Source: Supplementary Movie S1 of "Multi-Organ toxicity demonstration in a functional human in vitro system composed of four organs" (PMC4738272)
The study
The authors build a pumpless, rocker-driven microfluidic platform in which human liver, cardiac, skeletal muscle and neuronal cultures share one recirculating serum-free medium, and assess each culture's viability and function, with and without drugs.

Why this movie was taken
It is part of the functional assessment of the skeletal muscle module after 14 days in the four-organ system under flow, in the baseline experiment without drugs. Human muscle progenitors from biopsies were grown on DETA-coated glass coverslips and differentiated into myofibers before joining the system. After co-culture, individual coverslips were examined by video under broad-field electrical stimulation. The movie is a single greyscale transmitted-light view with no fluorescent marker, so grey levels do not report a specific molecule. It has 397 frames of 720 by 480 pixels. No clock or scale bar is printed; frame rate, magnification, stimulation frequency and the times of the pulses in this clip are not stated.

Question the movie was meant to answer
What mechanical activity, if any, do the muscle cells show after 14 days in the system, and where and when in the clip?

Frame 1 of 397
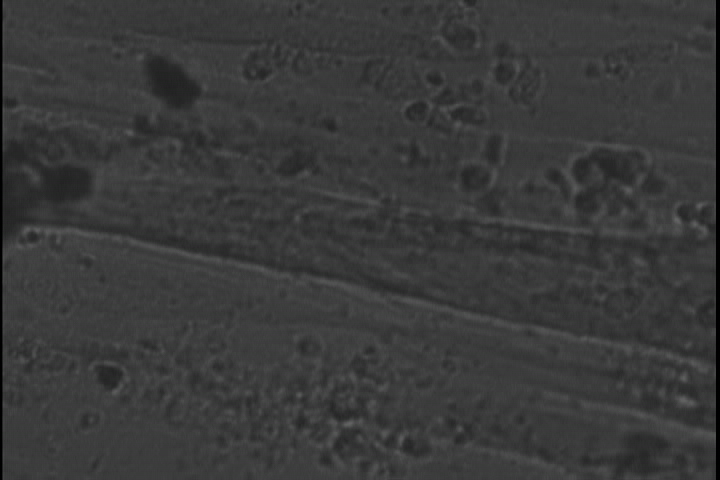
These are human skeletal muscle fibers, each made when mononucleated progenitors from a biopsy fused into a long multinucleated cell. One broad myofiber crosses the view, its two bright edges marking the refractile cell border. Thinner, roughly parallel fibers or elongated cells flank it, as expected where myotubes align with one another. Its interior looks finely granular with faint lengthwise streaks, probably myofibrils and organelles; I cannot make out convincing sarcomere striations, so maturity can't be judged from this frame. Rounded bodies, granular patches and dense clumps lie over and between the fibers, likely dead or detached cells and debris after 14 days in serum-free medium, though an unlabelled view cannot identify them.

In working muscle, a field pulse depolarizes the sarcolemma, voltage sensors in the T-tubules open ryanodine receptors, and calcium released from the sarcoplasmic reticulum lets myosin pull on actin; calcium reuptake then relaxes the fiber. Stimulation tests that whole chain, since an intact outline alone doesn't prove contractility. A twitch should move the fiber's edges and contents along its axis, carrying attached debris with them, then return them.

For now, the fiber is attached and structurally continuous across the view. One still cannot tell rest from contraction, so this is the positional reference.

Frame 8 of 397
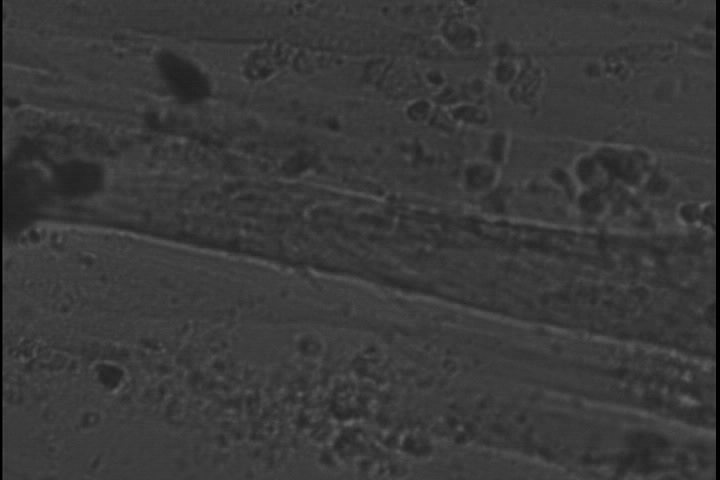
The myofiber is most likely relaxing, being let back lengthwise after a pull rather than starting one. Its granular contents and the dark clump at one end of its visible stretch travel together toward the opposite end, and the contents also swing slightly sideways. Near and far contents travel similar distances, so this stretch is carried almost as a unit rather than strongly compressed. A slight kink appearing in the lower edge fits slack entering the fiber as tension falls.

The dark body above the fiber moves just as far, although the tissue around it hardly moves, so it is probably tethered to the fiber or to something the fiber pulls. Debris just below and the rounded cells near the upper border barely move, which argues against stage drift or fluid flow.

The travel starts slowly and is still under way after seven frames, as expected if calcium is being cleared, cross-bridges are detaching and stretched attachments are recoiling. A slow shortening is not excluded until the opposite stroke is seen, and neither calcium nor a pulse is visible.

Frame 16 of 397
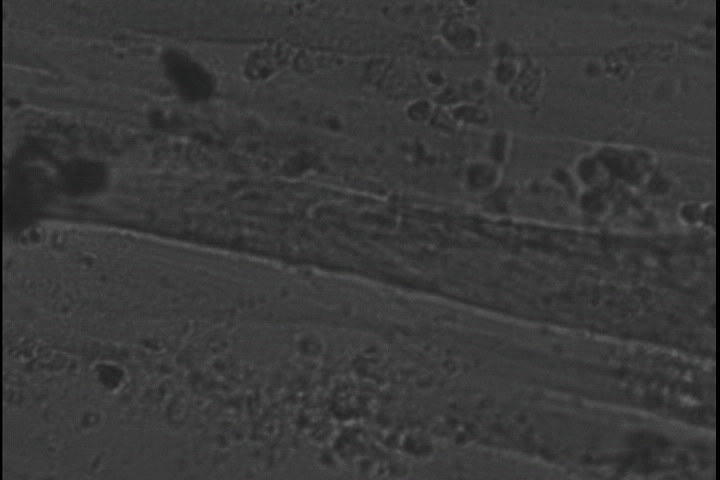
The myofiber finishes its return and settles. Its contents and the clump do the last part of their travel by about frame 12 or 13, then only creep through frame 16. The dark body above the fiber follows the same course, while debris below remains still. Most of the travel came before frame 8, and its gradual fading looks like elastic return approaching a resting length, not like a stroke being driven to a peak.

At rest, calcium has probably been pumped back into the sarcoplasmic reticulum, tropomyosin again blocks most myosin-binding sites on actin, and passive tension in the fiber and its attachments sets its position. A held contraction would look just as still, so what separates the two is the next movement: a fast stroke in the opposite direction would mark this position as rest. No frame rate is given, so the true speed is unknown.

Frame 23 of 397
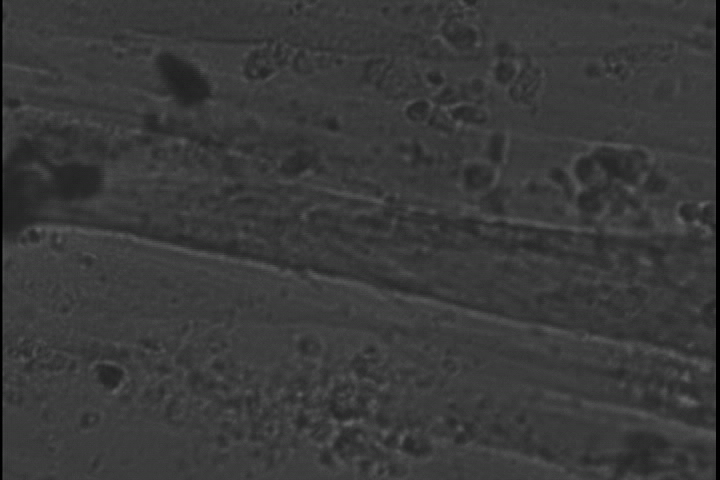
The myofiber rests through frame 21 and then contracts abruptly. By frame 23 its contents from near to far have moved toward the clump-bearing end and slightly sideways, together with the clump and the dark body above it, while debris below stays put. The fiber edge is already split between video fields in frame 22, so the motion is fast even within one frame.

The stroke runs opposite to the earlier drift and much faster. A twitch usually rises faster than it decays, so calcium release is probably engaging cross-bridges now, and the quiet spell before it was rest. Near and far contents move together, so the shortening sarcomeres probably lie mostly beyond the clump-bearing end of the view and draw this stretch after them. The dark body starts slightly later than the fiber's contents, as a loosely tethered load would. Sudden recoil from a held contraction remains possible, and no pulse is marked.

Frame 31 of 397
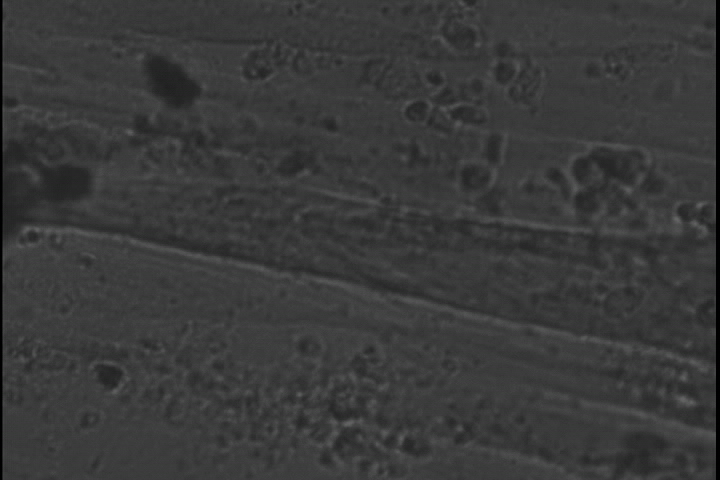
The myofiber completes its pull, stays near its peak only briefly and is already letting go. Its contents reach the peak near frame 27 or 28, move little until about 30, and by 31 have slipped back by roughly a tenth of the travel. The clump and the dark body above follow, while debris below barely moves. Contraction takes about six frames, against roughly a dozen for the opening return, an asymmetry that favors contraction now and relaxation then.

The visible stretch is neither clearly shortened nor clearly lengthened. Its lengthwise travel is nearly the same along its visible length, while its sideways swing is largest near the clump and almost absent at the far end. The fiber is thus drawn endwise and pivots toward the line of pull, and the kink in its lower edge flattens as slack is taken up. The force probably comes mostly from beyond the visible end.

Near the peak, calcium-activated cross-bridges probably balance elastic resistance; the small slip suggests that calcium is beginning to fall. No pulse is marked.

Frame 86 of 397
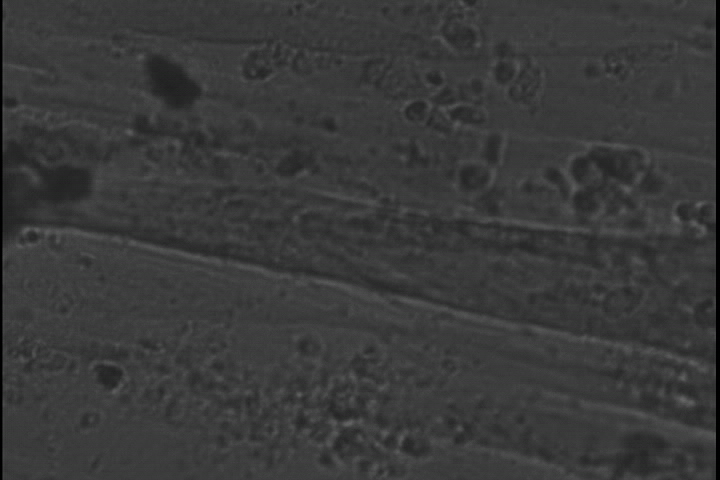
The myofiber is twitching repeatedly, and each cycle ends with full return. After frame 31 it relaxes until about 45, rests, and pulls again at 52, peaking near 57 or 58. Its contents and the dark body above then drift back until about 75, rest until 81, and pull once more at 82, having covered at least nine tenths of the travel by 86. The kink in the lower edge returns with slack and flattens with the pull, while debris below stays put. The complete relaxation between pulls makes sudden recoil an unlikely explanation for the fast stroke.

Slow return probably reflects calcium reuptake, cross-bridge detachment and elastic recoil. Successive pulls at 22, 52 and 82 are 30 frames apart, and this regularity favors pacing by field pulses, though rhythmic spontaneous firing remains possible. Near-identical travel shows no fatigue or detachment so far, so excitation-contraction coupling probably still works after 14 days.

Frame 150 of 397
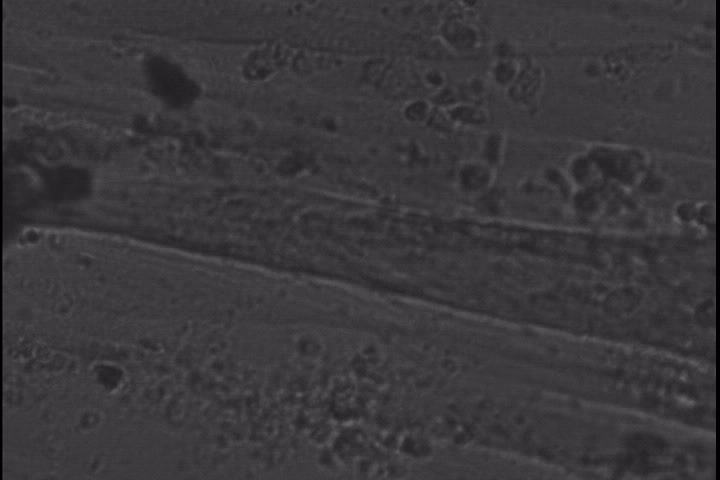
The myofiber keeps twitching on the same schedule, with no visible loss of excursion. It relaxes from the pull begun at 82, pulls again at 112, and still lies near its contracted position at 120. Its contents and the dark body above drift most of the way back by about 131 and creep to rest by about 138. The next pull begins at 142, has covered most of its travel by 146, peaks near 148, and is just starting to release at 150. The kink reappears with slack and flattens with pull, while debris below stays fixed.

Onsets at 112 and 142 fall where the 30-frame period predicts, strengthening the case for field pacing, though a steady intrinsic rhythm isn't excluded. If this is standard interlaced video near 30 frames per second, played in real time, the rate is about 1 Hz.

Each rest phase suggests that calcium is cleared well enough for separate twitches rather than a fused contraction. Stable excursion suggests release and attachments are holding, but a few beats barely test fatigue.

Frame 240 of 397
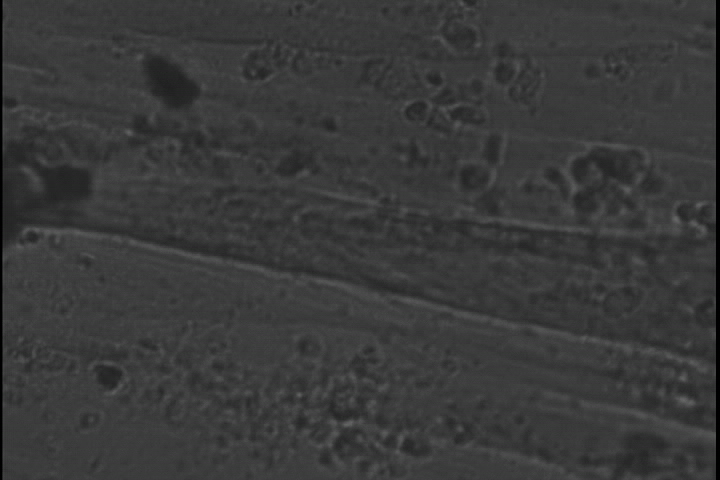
The myofiber goes on twitching in time with its earlier schedule, and its pulls are as large as before. It pulls at 172, 202 and 232. Its contents and the dark body above start to leave the contracted position around 210, cover about two thirds of the return by 217, and creep back until about 225 before the pull at 232 peaks near 238. By 240 release is just starting. Debris below stays fixed.

All onsets fit one period of about 30 frames with no missed beat. That clock-like timing further favors field pacing; primary human muscle cells cultured without neurons typically do not contract spontaneously (PMC7909653).

The return starts gently, runs fastest midway and ends in a long creep. This fits force falling as calcium is resequestered and cross-bridges detach, with stretched fiber and attachments recoiling. Contracted and resting positions are nearly unchanged, so no fatigue, contracture or detachment shows. The tissue just above moves in the same phase but about half as far, and the movement fades with distance from the fiber, which looks more like dragging than independent contraction.

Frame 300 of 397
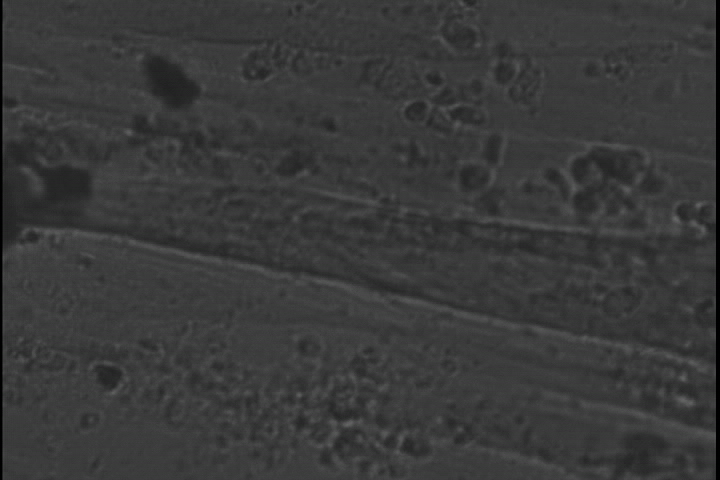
The myofiber is still contracting and relaxing on the same schedule, and its mechanical state is essentially unchanged. After a pull at 262 it is near its contracted position at frame 270; its contents and the dark body above drift more than half of the way back by 277 and nearly fully by 285. After a short rest it pulls again at 292, has covered most of the travel by 296, peaks near 297 or 298, and begins to release by 300. Debris below stays fixed.

Both onsets keep to the 30-frame period, so the pacing hasn't drifted visibly. If playback is real time at 30 frames per second, the fiber makes most of its pull in roughly 0.1 s, peaks at about 0.2 s, and needs about 0.5 s for most of its return. Such slow relaxation would suit cultured myotubes, since embryonic myosins activate and relax more slowly than adult ones (PMC10427763), although calcium reuptake and passive recoil also shape it. Repeatable excursion shows no visible fatigue or contracture, but displacement isn't a direct measure of force.

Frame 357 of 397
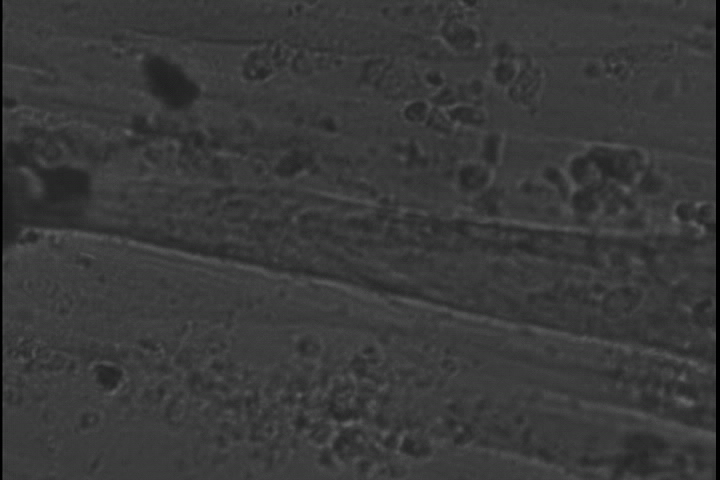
The myofiber is still completing full twitches at its established pace, and its contracted state is unchanged since frame 300. It pulls at 322 and peaks near 327 or 328. Its contents and the dark body above stay near the peak for only two or three frames, have begun to slip back by 331, make most of their return by 342, and are almost still from 346 to 349. A new pull begins at 352 and is nearly complete by 357, while debris below stays fixed.

The onsets near 22 and 352 are eleven 30-frame periods apart, so any timing drift is very small. This strengthens the case for external pacing, although no pulse is visible.

The brief dwell at the peak before return probably reflects calcium and attached cross-bridges outlasting the membrane's action potential. Matching end positions suggest that calcium release, reuptake and anchorage keep pace at this rate, with no visible fatigue or contracture. A few seconds of twitching, if playback is real time, is only a light endurance test.

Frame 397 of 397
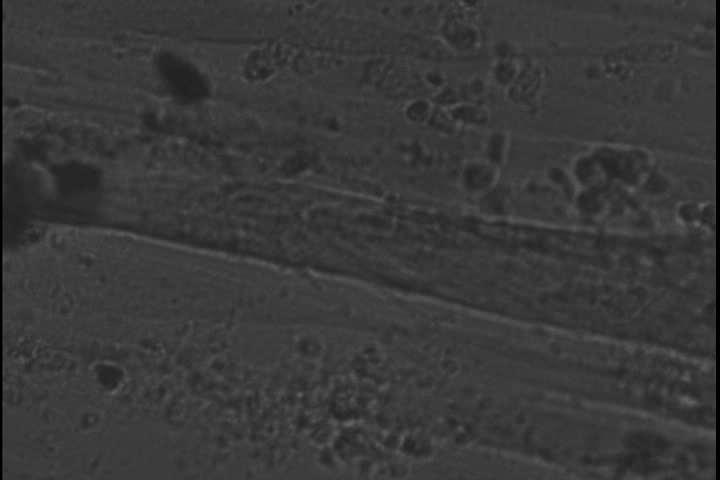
The myofiber relaxes, twitches once more on schedule, and is partway through another relaxation when the clip ends. Its contents and the dark body above have made about two thirds of their return by frame 367 and rest around 375 to 378. A new pull begins at 382, covers most of its travel by 386 and peaks near 388. Release is under way by 390, and by 397 about a third of the travel still remains, while debris below stays fixed.

The onsets at 352 and 382 are successive, so they again confirm the roughly 30-frame interval. From 22 to 382 spans twelve such periods, making external pacing the best explanation, though no pulse is visible.

After 14 days, this fiber thus still moves with repeated contraction and recovery, probably through intact excitation-contraction coupling and calcium reuptake. Its excursion shows no visible decline, but force and sustained endurance remain unmeasured. The tissue beside it follows in step with smaller travel, so that neighbor's own contractility is not shown.

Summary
This human myofiber, made by fusion of biopsy-derived progenitors, is pulled and let back rhythmically. Frame 1 catches it contracted and starting to relax; it returns mostly by 12 and rests until 21. A fast pull begins at 22 and peaks near 27-28. Thirteen pulls follow one another about 30 frames apart, from 22 to 382, with travel of roughly one-seventh of the fiber's width and no decline. Each makes most of its travel in about four frames and peaks after five or six. After two or three frames near the peak, return is nine-tenths complete about 14 frames later, then creeps to rest. The clip ends in relaxation, with about a third of the return still to go.

Field pulses probably depolarize the sarcolemma, releasing sarcoplasmic reticulum calcium that engages myosin with actin. Calcium reuptake, cross-bridge detachment and elastic recoil then restore position. Debris below stays nearly fixed, excluding stage movement. No missed beat, fatigue or contracture appears, but neither calcium, pulses nor force was recorded.

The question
The movie answers this clearly for mechanical activity and only partly for its cause. The broad myofiber twitches throughout the clip. Its visible stretch slides lengthwise almost as a unit, and swings sideways most near the clump-bearing end. Frames 22-31 show a pull and the start of release; 56-86 show a full return, rest and new pull. The tissue just above moves in step but about half as far, fading to almost nothing about one fiber width away. The period is 29.97 frames with scatter under a tenth of a frame, which at standard video rate is 1.00 Hz. Such timing strongly suggests an electronic pacer, and primary human muscle cells without neurons typically do not contract spontaneously (PMC7909653). Without pulse marks or an unstimulated interval, spontaneous rhythm isn't strictly excluded. One field cannot show how many fibers on the coverslip contract.

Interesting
First, the visible stretch hardly changes length: near and far contents travel almost equally, with strain of only about 0.2 percent. The shortening sarcomeres probably lie beyond the clump-bearing end, with this stretch weaker, passive or held at constant length while active. I am fairly sure of the near-uniform travel, not its cause. Wider-field tracking with sarcomere and adhesion staining would test it.

Second, movement fades with distance on both sides of the fiber, without a visible delay. That pattern favors dragging through adhesions over independent contraction of the neighbors. The dark body above is an exception: it travels as far as the clump while its surroundings barely move, and it starts slightly late, so it is probably tethered to the fiber. Single-fiber calcium imaging, or cutting the connection, would test this.

Third, return is slower than contraction. Immature calcium reuptake, slow embryonic myosin (PMC10427763) or compliant attachments could explain this. I am confident in the asymmetry, less in the mechanism. Combined calcium and force recording, SERCA inhibition, and a frequency ramp looking for twitch fusion would test it.

